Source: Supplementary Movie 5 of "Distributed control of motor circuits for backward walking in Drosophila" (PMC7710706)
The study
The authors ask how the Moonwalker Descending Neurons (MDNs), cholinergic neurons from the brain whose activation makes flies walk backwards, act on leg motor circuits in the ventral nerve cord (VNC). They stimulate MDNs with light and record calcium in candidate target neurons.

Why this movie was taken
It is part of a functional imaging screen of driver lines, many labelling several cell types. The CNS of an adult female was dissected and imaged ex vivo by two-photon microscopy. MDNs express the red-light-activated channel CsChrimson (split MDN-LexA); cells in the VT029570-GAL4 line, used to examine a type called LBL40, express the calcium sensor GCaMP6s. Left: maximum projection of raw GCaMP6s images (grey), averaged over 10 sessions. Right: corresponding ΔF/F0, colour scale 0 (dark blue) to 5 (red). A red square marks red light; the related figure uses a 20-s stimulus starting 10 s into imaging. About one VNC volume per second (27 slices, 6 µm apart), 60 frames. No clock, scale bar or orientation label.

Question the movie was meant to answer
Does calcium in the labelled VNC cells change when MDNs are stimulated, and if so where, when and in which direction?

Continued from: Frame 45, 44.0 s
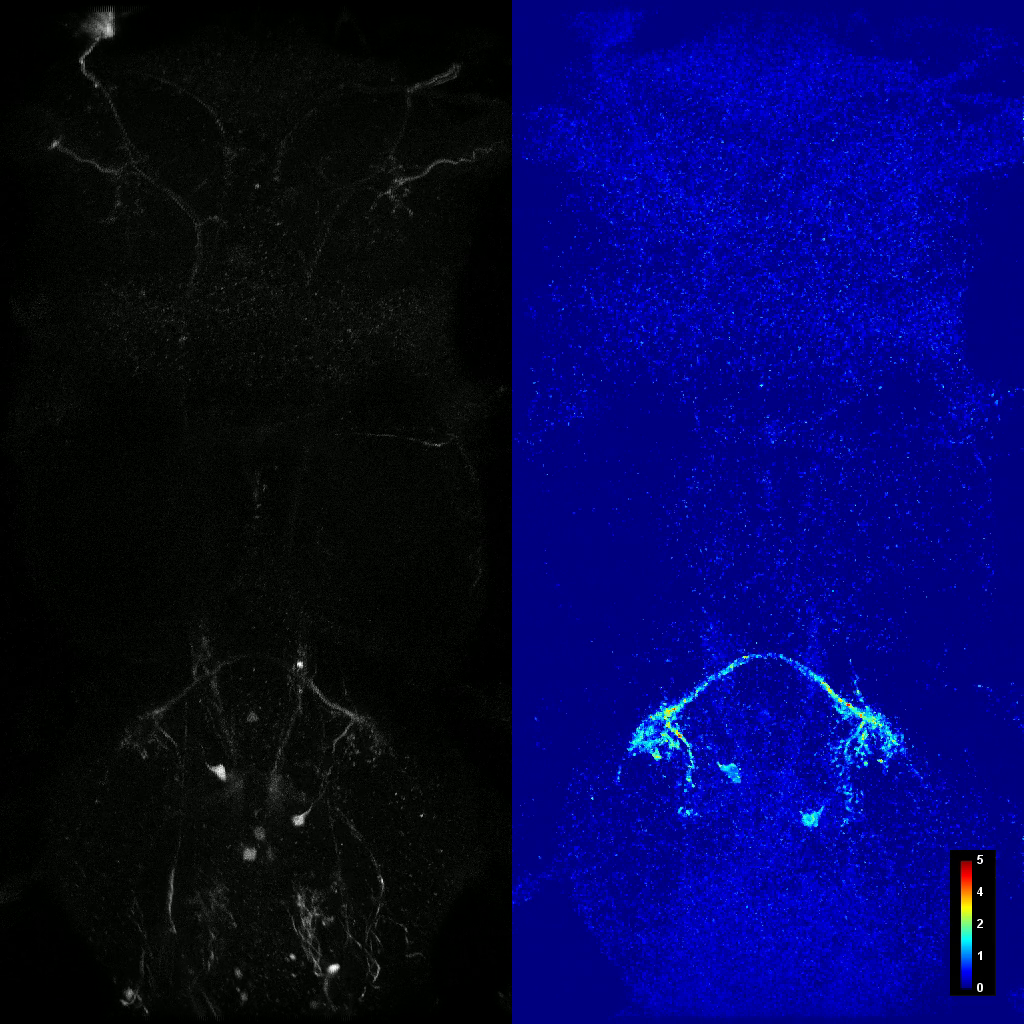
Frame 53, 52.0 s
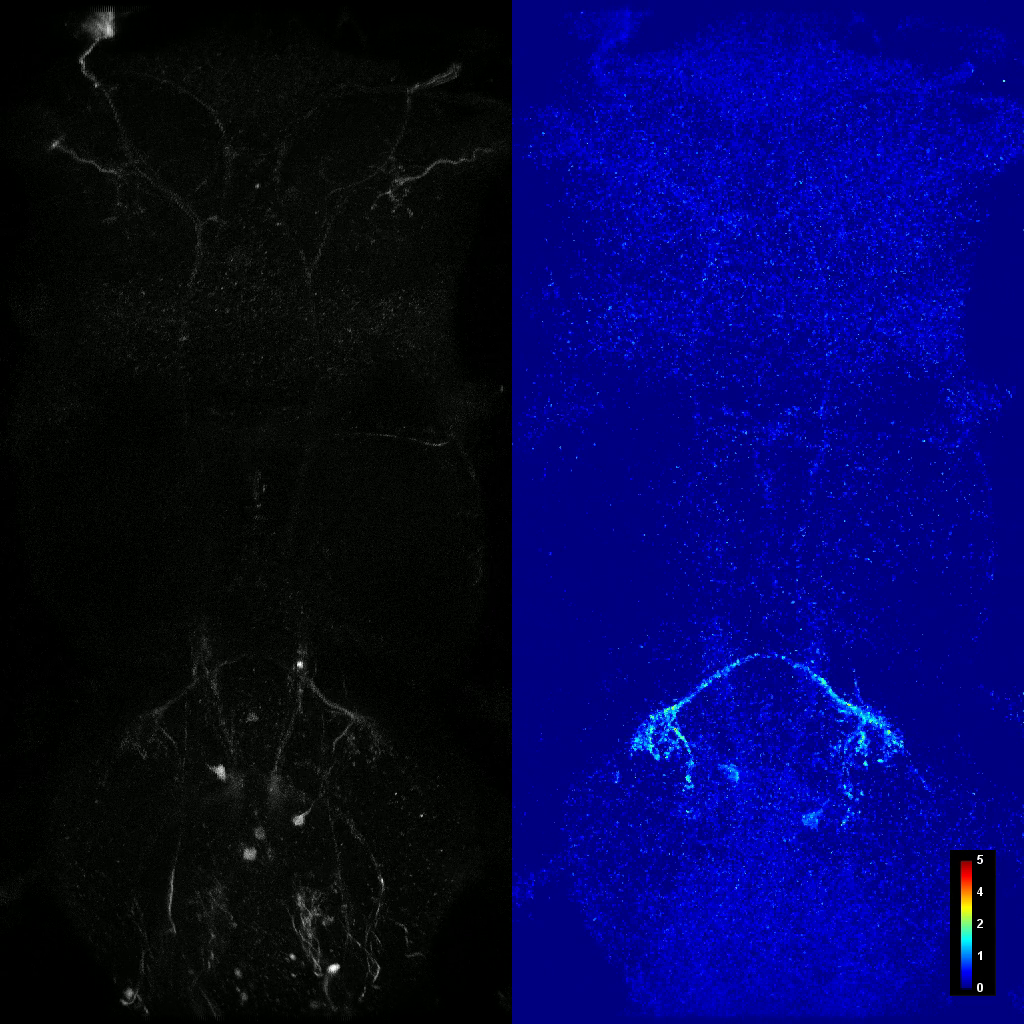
The bilateral neurons are still returning to rest 22 s after the light went off, and their calcium is falling more slowly than it did early in recovery. Every compartment has lost about a third of its ΔF/F0 since 44 s: the thick branches drop from about 1.8 to 1.2, the somata from about 1.2–1.4 to 0.85, and the commissure at the midline from about 0.6 to 0.4. This shared proportional decline is what a shrinking load leaving through pumps and exchangers would give, although weak residual firing cannot be excluded.

The small midline soma is also still settling, about a third above rest in the raw image.

One front-leg neurite and its tract show slightly more ΔF/F0 speckle and are now 25–30% brighter than at the start in the raw image. The rise began after light-off, built up gradually and has no counterpart at light onset, while the tissue has shifted slightly, so slow movement into focus is more likely than recruitment, though late activity is not excluded. The other labelled somata remain at baseline.

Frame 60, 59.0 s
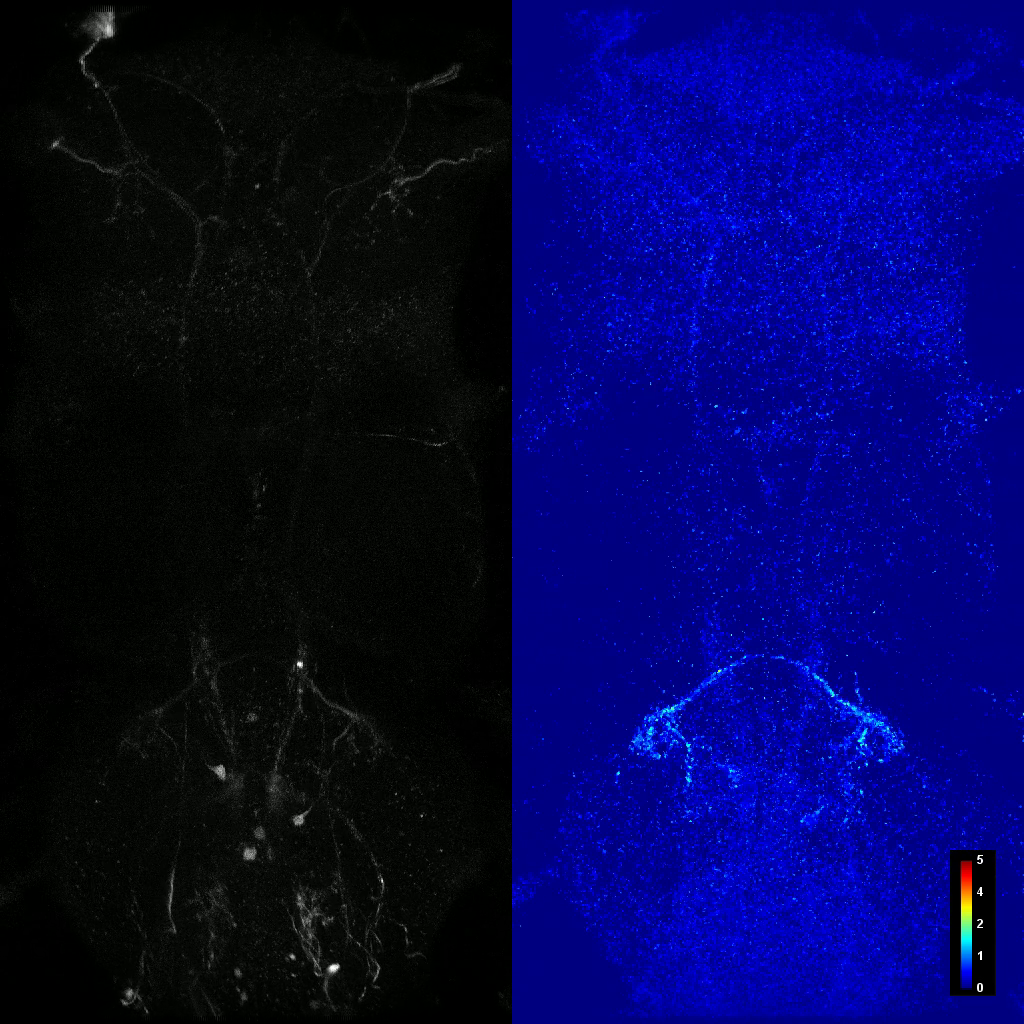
The bilateral neurons have almost recovered 29 s after the light went off, and all compartments keep a small remainder. The thick branches hold about 0.9, the somata about 0.5–0.6 against a resting reading near 0.2, and the midline commissure about 0.3, each roughly a tenth to a fifth of its level in the light. In the raw image the somata are still about 40–60% brighter than before the light, so they have not emptied ahead of the neurites; their faint ratio only blends with the surrounding speckle. Slow calcium clearance across the whole cell explains this most simply, though weak residual firing could sustain it.

The small midline soma is down to about 20% above rest. The front-leg neurite that brightened gradually after light-off stays brighter, about 20–25%, without any tie to the stimulus.

Across the movie, moonwalker drive reversibly raises calcium in one bilateral set of VT029570-GAL4 neurons in the hind-leg neuromere, probably LBL40, and weakly in one midline soma. This fits net excitation, but cannot show whether the input is direct, and with no legs attached it does not test walking. No labelled cell visibly dims in the raw image during the light, so inhibition is not seen, although cells with low resting calcium could hide it.

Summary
Moonwalker neurons carry a backward-walking command from the brain to leg circuits in the ventral nerve cord. Here, red light opens CsChrimson in them, and GCaMP6s reports calcium in VT029570-GAL4 cells. From 0 to 9 s the labelled cells rest near baseline. At 10 s a bilateral set of neurons in the hind-leg neuromere admits calcium in its midline-crossing commissure and arbors, reaching ΔF/F0 of about 1 within one volume and 3–3.5 by 12 s. The commissure and twigs then level off, while thick branches climb to the top of the scale. One soma on each side starts in the same volume but climbs more slowly, from about 0.5 at 10 s to 2.9 and 3.5 at 28 s. Sustained firing probably maintains this state. A small midline soma nearly doubles its raw brightness over the same period. The light goes off between 29 and 30 s, and from 31 s calcium falls without rebound, as extrusion presumably outpaces entry. By 44 s the midline commissure is near 0.6 and the somata about 1.2–1.4. At 59 s every compartment keeps roughly a tenth to a fifth of its response. Most other labelled cells never respond detectably.

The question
Yes: calcium rises in one bilateral set of labelled neurons, in commissure, arbors and paired somata, all in the hind-leg neuromere. It starts in the first lit volume (10 s), lasts through the light (28 s) and decays afterward (44 and 59 s). The baseline at 0 s, the unresponsive neighbours and the lack of any tissue-wide lightening argue against light leak. The movie answers where, when and in which direction clearly for this set. The ΔF/F0 scale hides decreases, but the raw image shows no labelled cell clearly dimming during the light; weak inhibition of cells with low resting calcium could still be missed. The set is probably LBL40. In the male nerve cord connectome LBL40 is a bilateral cholinergic neuron among the top targets of MDN (PMC13384506), so direct input is plausible, but this movie cannot show it. The need for moonwalker activation (no control without CsChrimson is shown) and any role in walking remain open.

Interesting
First, recovery is slow. After light-off most neurites and the somata take about 7–10 s to lose half their signal, and some remains at 59 s. Arbors in the LUL130 line in the same study, with the same sensor and stimulus, take 3–4.5 s, so GCaMP6s alone is an unlikely cause. These neurons may keep firing weakly after the command, or clear a larger calcium load. The difference is clear, the cause is not. Patch recording or voltage imaging after light-off would separate these.

Second, compartments load at different speeds. Twigs and commissure level off within about 3 s, whereas thick branches and somata climb for 10 s or more; after light-off the thin parts also fall fastest at first. Surface-to-volume ratio would explain this. The commissure's midline part also eases by about a tenth by 28 s, a small, patchy change that may reflect adaptation. Varied light durations and simultaneous electrophysiology would test it.

Third, a small midline soma brightens from about 11 s to nearly twice its resting level by 28 s, then fades to about 20% above rest by 59 s. Nearby somata stay flat, so a focus shift is unlikely. It may be a weakly recruited second type, perhaps reached indirectly. I am fairly sure of the response, not of the identity. Single-session traces, a cleaner driver and no-CsChrimson controls would help.

